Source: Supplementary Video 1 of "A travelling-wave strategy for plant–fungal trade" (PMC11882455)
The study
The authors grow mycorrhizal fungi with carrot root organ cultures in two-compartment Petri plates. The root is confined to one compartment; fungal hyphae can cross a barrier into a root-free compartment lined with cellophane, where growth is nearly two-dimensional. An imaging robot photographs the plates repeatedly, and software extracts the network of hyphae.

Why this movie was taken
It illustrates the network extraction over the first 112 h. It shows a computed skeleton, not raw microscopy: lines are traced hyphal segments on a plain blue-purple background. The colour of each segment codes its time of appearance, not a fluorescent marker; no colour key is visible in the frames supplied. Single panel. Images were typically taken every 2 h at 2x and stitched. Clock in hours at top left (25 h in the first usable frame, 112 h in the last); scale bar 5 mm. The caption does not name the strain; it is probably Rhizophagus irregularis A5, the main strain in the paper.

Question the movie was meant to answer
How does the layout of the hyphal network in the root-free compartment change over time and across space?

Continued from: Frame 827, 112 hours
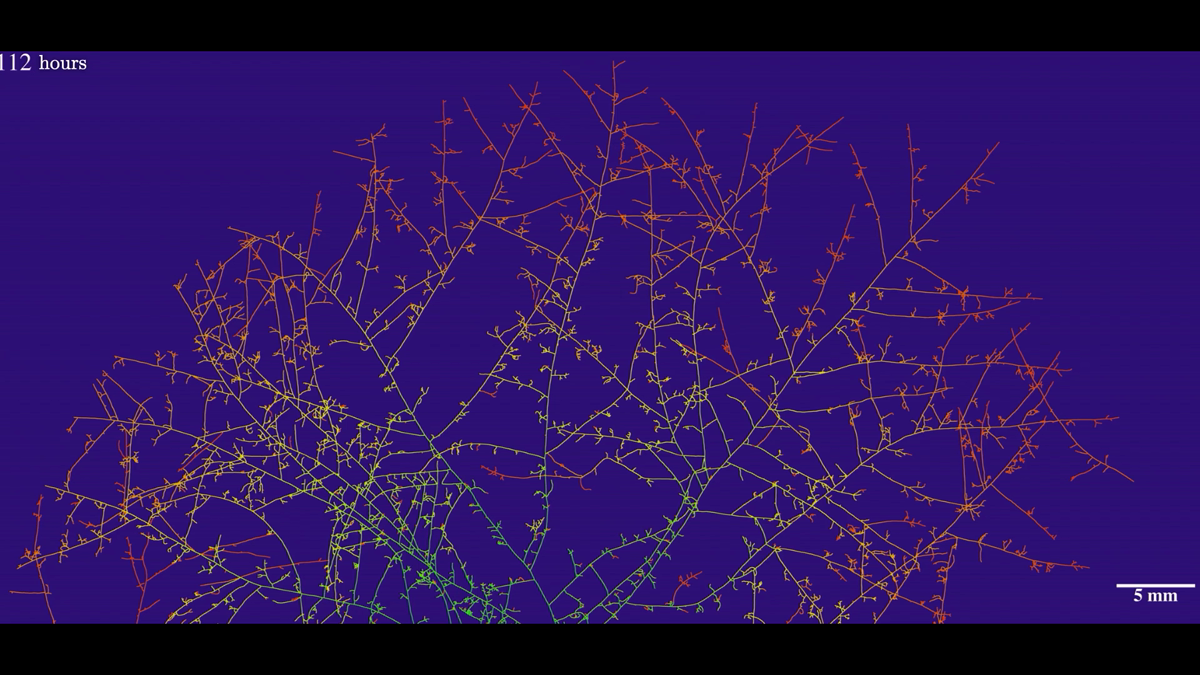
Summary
The arbuscular mycorrhizal fungus lives on carbon from its carrot root host and, from other work, pays for it with phosphate absorbed by its external hyphae. At 25 h its network was a sparse fan reaching nearly 12 mm from the entry edge of the view. Runner tips then advanced at about 0.3 mm/h, carrying the front to nearly 16 mm at 40 h, nearly 25 mm at 69 h and 29 mm at 83 h, with no slowing in open ground or in the crowded left cluster. Young hyphae just behind the tips produced most laterals. Some became new runners, while many stayed short tufts. From about 55 h laterals bridged neighbouring runners, and older ground gained few branches. One far-left tip stopped at about 74 h; other left-side tips stopped between about 84 and 93 h and the central leader near 107 h, probably at the dish boundary, because their endpoints fit one circle of about 44 mm radius. Right-hand runners still advanced in the last growth interval, to 112 h. Carbon supply, streaming and fusion were not visible.

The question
The network expands as an outward-travelling growth zone: tips claim ground at near-constant speed, branches fill in just behind them, and the older mesh then changes little. Comparing 26, 69, 97 and 112 h shows this, because the early trunks and many gaps persist while new segments appear mainly at the margin. In the middle of the fan, hyphal density rises as the front passes and then levels off at roughly 1.0 to 1.3 mm per square mm; the 5 mm nearest the entry edge hold about 1.3 from 69 h to 112 h. Layout also differs across space, with a tight left mesh, open central gaps and a later-filling right side. The movie answers the question clearly for layout, but only partly for mechanism. One colony is shown, left-side growth after about 84 h is probably confined, several hyphae appear whole or come and go because tracing missed them, and a skeleton cannot separate fusion from crossing.

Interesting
First, tips in crowded and open areas kept similar speeds. The fungus may regulate tip number rather than tip speed when carbon is limited. I am fairly sure of the speeds, unsure of the cause. Reducing sugar to the root while tracking tip speed and branching rate would test it.

Second, older hyphae rarely branched even beside empty gaps, although a few late laterals show they still can. Phosphate depletion or ageing could restrain them. The pattern is clear; its cause is a guess. Adding phosphate locally to an old gap, or cutting a runner's tip, would separate nutrient from tip control.

Third, stopped tips sprouted tufts, and a branch near one of them turned back along the arc and met the crowded cluster. That branch was already a stub about 4 h before the tip stopped, so arrest did not start it, though blocked growth may still have been redirected into it. Ordinary delayed branching could look the same, and confidence is low. Small barriers placed before selected runners, with unblocked neighbours as controls, would test this; high-magnification streaming movies would show whether the resulting contacts fuse.

